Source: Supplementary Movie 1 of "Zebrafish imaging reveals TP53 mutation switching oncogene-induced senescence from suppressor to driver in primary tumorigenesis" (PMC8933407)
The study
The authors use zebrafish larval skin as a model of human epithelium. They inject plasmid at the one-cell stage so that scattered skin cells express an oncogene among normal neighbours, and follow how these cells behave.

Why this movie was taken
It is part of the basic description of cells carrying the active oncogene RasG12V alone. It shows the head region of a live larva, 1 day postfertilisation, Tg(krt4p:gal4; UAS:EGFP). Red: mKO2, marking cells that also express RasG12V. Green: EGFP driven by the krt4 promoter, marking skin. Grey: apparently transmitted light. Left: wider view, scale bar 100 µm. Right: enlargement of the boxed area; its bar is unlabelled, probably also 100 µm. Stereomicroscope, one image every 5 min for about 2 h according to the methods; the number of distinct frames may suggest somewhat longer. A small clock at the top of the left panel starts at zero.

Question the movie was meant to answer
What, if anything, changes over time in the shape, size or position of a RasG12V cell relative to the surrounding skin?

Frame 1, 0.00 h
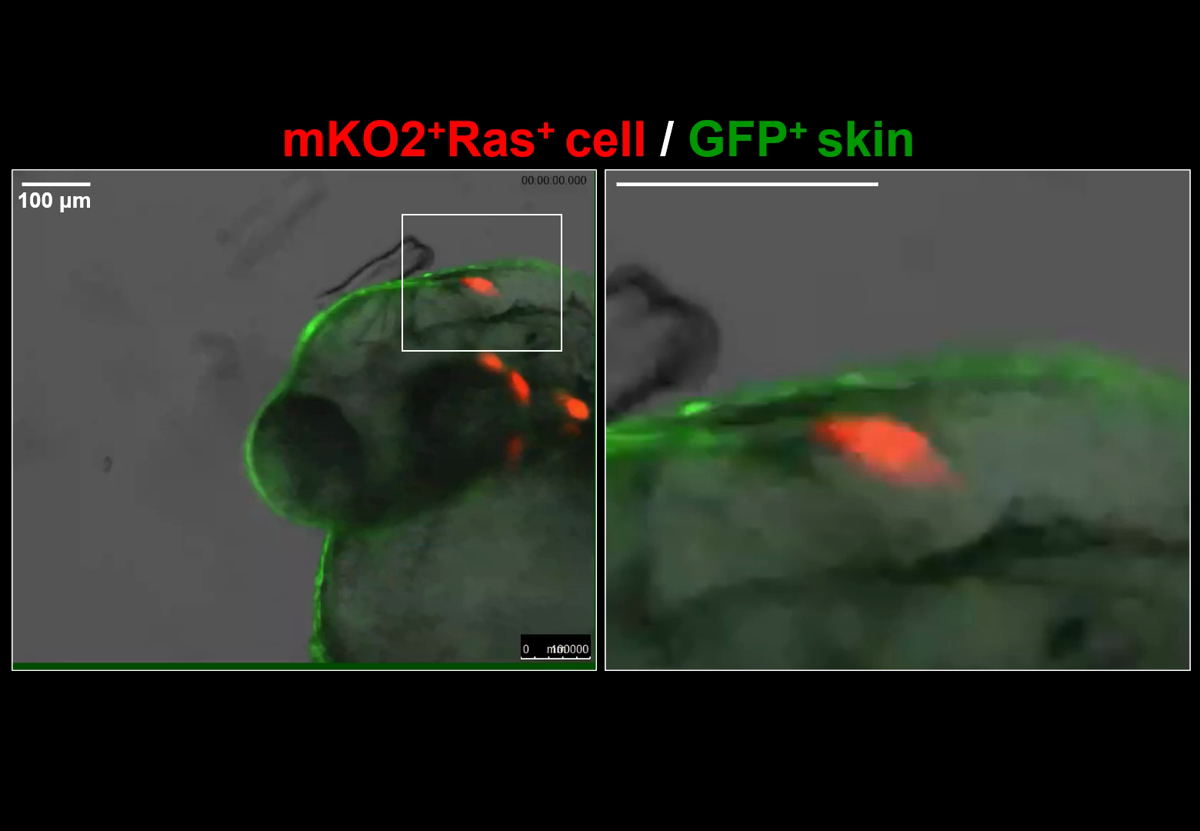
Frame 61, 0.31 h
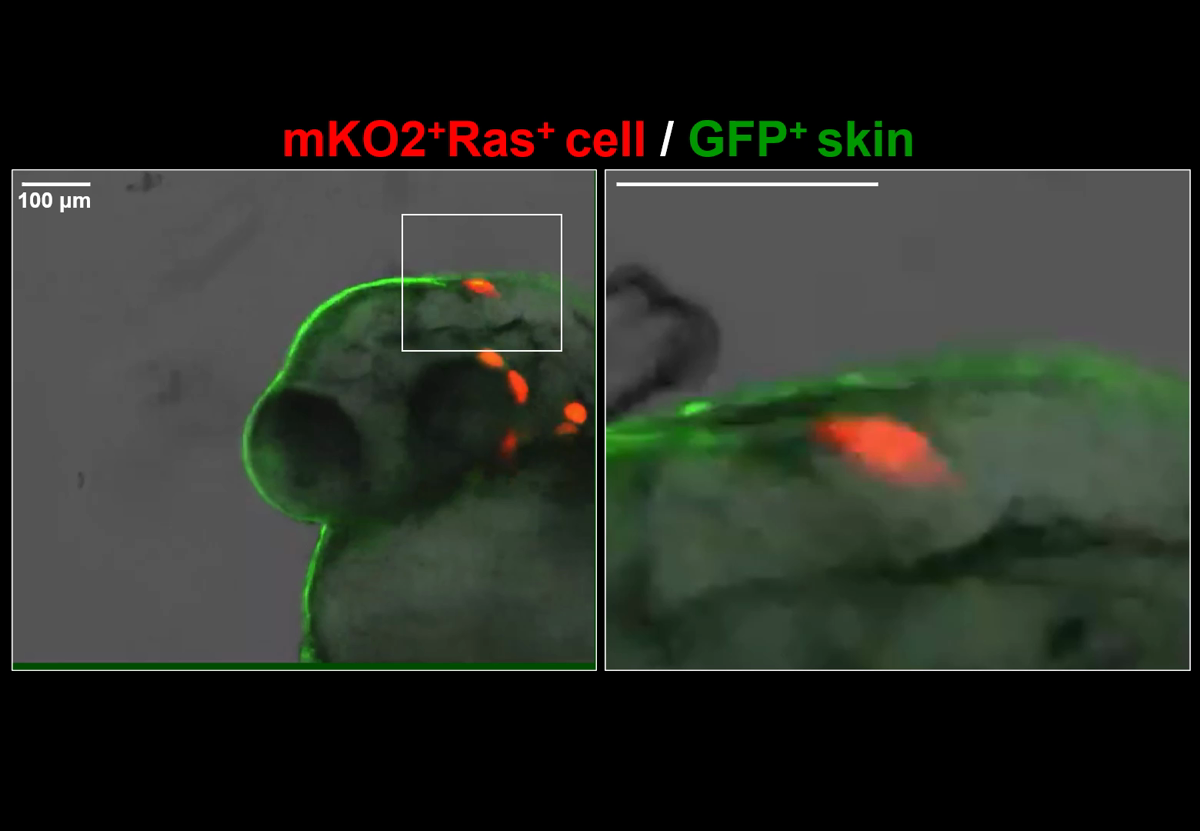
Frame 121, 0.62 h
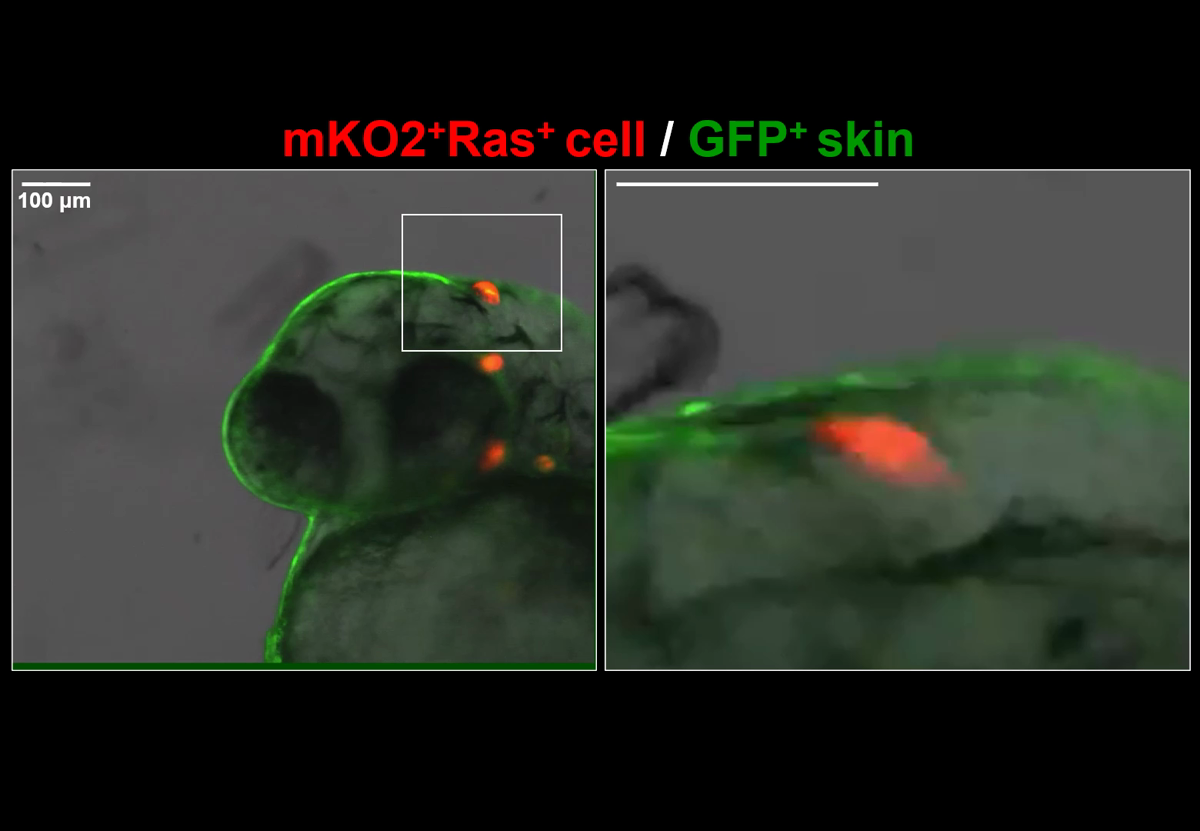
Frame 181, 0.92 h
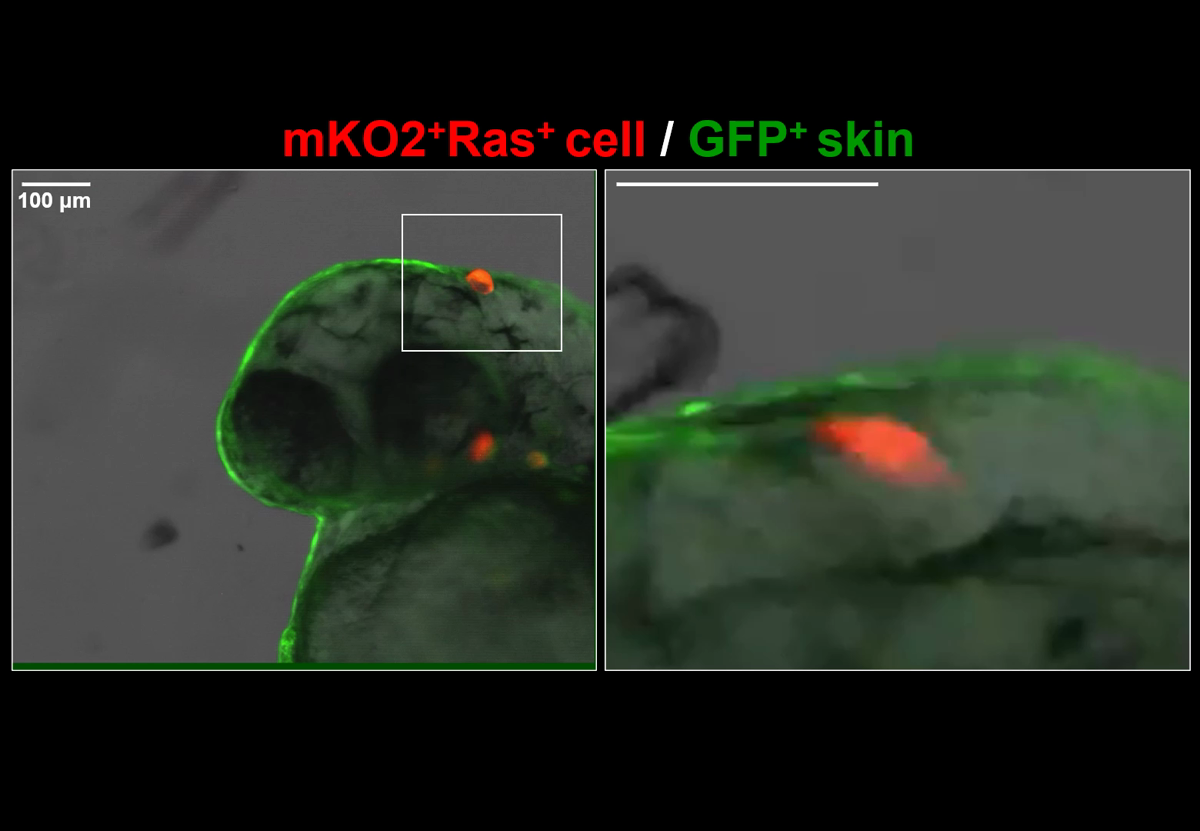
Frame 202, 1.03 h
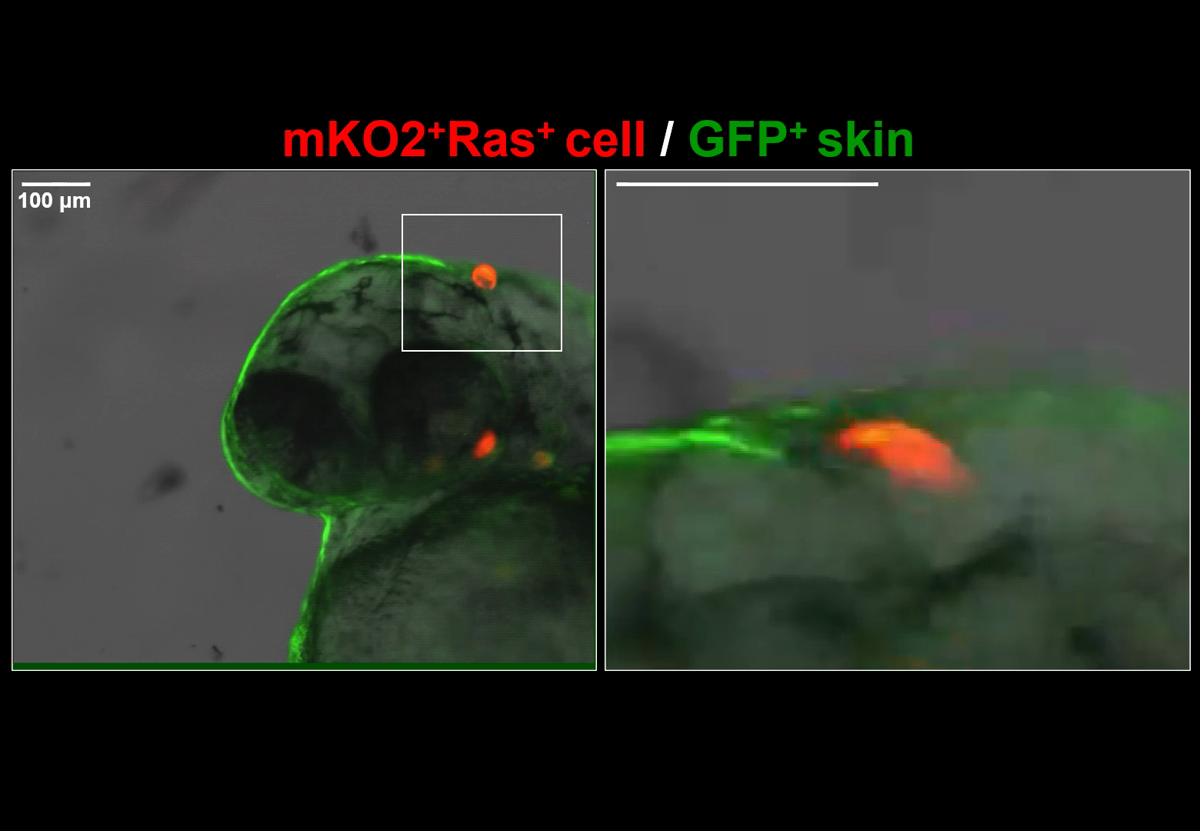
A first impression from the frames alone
A spread RasG12V cell rounds up in the skin and its top comes level with, or slightly past, the skin surface. Seen: the cell loses its tapered ends and goes from about 50 by 22 µm to dome, cap and near-sphere (about 38 by 34 µm). Its top goes from nearly 20 µm inside the EGFP contour to level with it or slightly past it. The two panels show the same event, not two. Known: Ras-transformed cells surrounded by normal cells round and extrude apically in cultured epithelia. Inference: this is early apical extrusion. Part of the approach accompanies head roll, detachment is not seen, and the still ending says nothing about fate.

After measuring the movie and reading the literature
Cancer-gene skin cell rounds up, reaches skin surface
In one live fish larva, one skin cell carrying an active Ras cancer gene changes from a tapered to a ball-like outline and its top becomes level with the skin edge, which is close to what the paper says this movie shows, although the head also turns and the cell is not seen to stand clear of the skin.

What cannot be tested comes first. There is no z-stack, no mKO2-only movie and no later image, so true shape, dependence on Ras and fate stay open. One test went against a simple reading: a thin plate-like cell turned by only 15-19 degrees could give both the first and last outlines.

What is seen is one cell in one larva. Its outline changes from tapered to nearly round. The movie holds 13 distinct images, shown wide and then replayed enlarged. The aspect ratio falls from 2.3 to 1.1 in both panels and at three thresholds. By the scale bar the cell goes from about 58 x 25 to 45 x 41 um, larger than first reported. At the stated interval this took about one hour, not two. Of two red cells followed to the end, one rounds and one does not.

The position claim is weaker. The top moves from about 25 um inside the skin outline to level with it. Depending on where the blurred EGFP edge is drawn, it ends between 5 um inside and 5 um outside, with at most 6 % of the cell beyond. A similar measurement finds 10-16 um for a plainly protruding cell in Movie 2.

Did the head simply turn? It turned somewhat: red cells leave view, and the eyes come closer in the last two steps, which include the largest shape step. But the aspect ratio falls from 2.42 to 1.42 while eye spacing is steady. A flat cell lying in the skin should also look thinner as it reaches the profile, and this one thickens. That last point is inference. I put real rounding at about 70 %, and early apical extrusion of this cell at about 55 %. Reintegration, division and death are not excluded for this cell by the movie; the paper's population data argue against division and apoptosis. Detachment is seen once, in Movie 2, in a cell already round.

The source paper reports this itself: RasG12V cells enlarge and apically protrude, citing this movie, with ball-shaped cells beside flat controls in Fig. 1c and Supplementary Fig. 1e. The authors' review repeats it. Rounding before extrusion is known for vSrc cells, and apical extrusion for KRasV12 periderm cells. What is added is a caution: the movie described as 'apically protrudes' shows an outline rounding and a rise partly mixed with head movement, ending level with the skin.

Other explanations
1. Head turn as the whole cause of the outline change: about 25 %; as a contributor to the rise, likely. FOR: eye spacing drops in the last two steps and a 15-19 degree turn of a thin 87 x 44 x 10 um plate suffices; red cells leave view. AGAINST: requires that plate to turn more face-on while reaching the skin edge, where a cell lying in the skin turns edge-on; rounding is under way while eye spacing is steady. Eye spacing is a coarse gauge and misses a turn about the axis joining the eyes.
2. Rounding followed by reintegration: about 10-15 %. FOR: seen in myoVb mutants and some vSrc cells. The movie ends too early to tell.
3. Mitotic rounding: about 5-8 %. FOR: fast rounding. AGAINST: no division seen; about 5 % of Ras+ cells take up EdU (Fig. 2c). Not excluded by the pixels.
4. Apoptotic rounding: about 5 %. AGAINST: protruded Ras+ cells are caspase-3 negative. No death marker here.
5. Focus or threshold artefact: under 5 %. AGAINST: same trend at three thresholds and in both panels.
Rivals 2-4 are alternatives for the cause or fate of real rounding; 1 and 5 deny it.

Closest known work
Nearest: PMC8933407 (source; opened): same movie, same conclusion. Left as new: only a measured outline and height course for one cell, and the caution about the head turn.
PMC10721949 (authors' review; opened): Ras cells gradually swelled and were apically extruded from larval skin.
PMC6224566 (opened): vSrc cells in the zebrafish enveloping layer round up, become taller, then extrude; some return. Same sequence; other oncogene and stage.
PMC8664939 (opened): krt4-driven KRasV12 periderm cells extrude apically and basally. Same tissue; emphasis on basal extrusion.
PMC8496789 (opened): myoVb-mutant periderm cells round and reintegrate; no oncogene.
PMC7080752, PMC5345014, PMC5794774 (abstracts only): apical extrusion of RasV12 cells from epithelia.

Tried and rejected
Single-threshold outline: the sign of the final height changes with threshold, so 'past the skin' was dropped. Ellipse volume: 19 to 40 thousand um3 if prolate, 44 to 44 thousand if oblate, so swelling is not claimed. My first eye measure gave 131 to 113 px; with more thresholds the first value was unstable (118-123), spacing is steady for images 2-11 and falls only at the end, so I withdrew the claim that the second half is the steadier one. Pigment and cell shifts agree to about 5 um from frame 285, but nearby points move together in a turn as well, so this does not test a turn. First Movie 2 height script failed on scale, rerun.

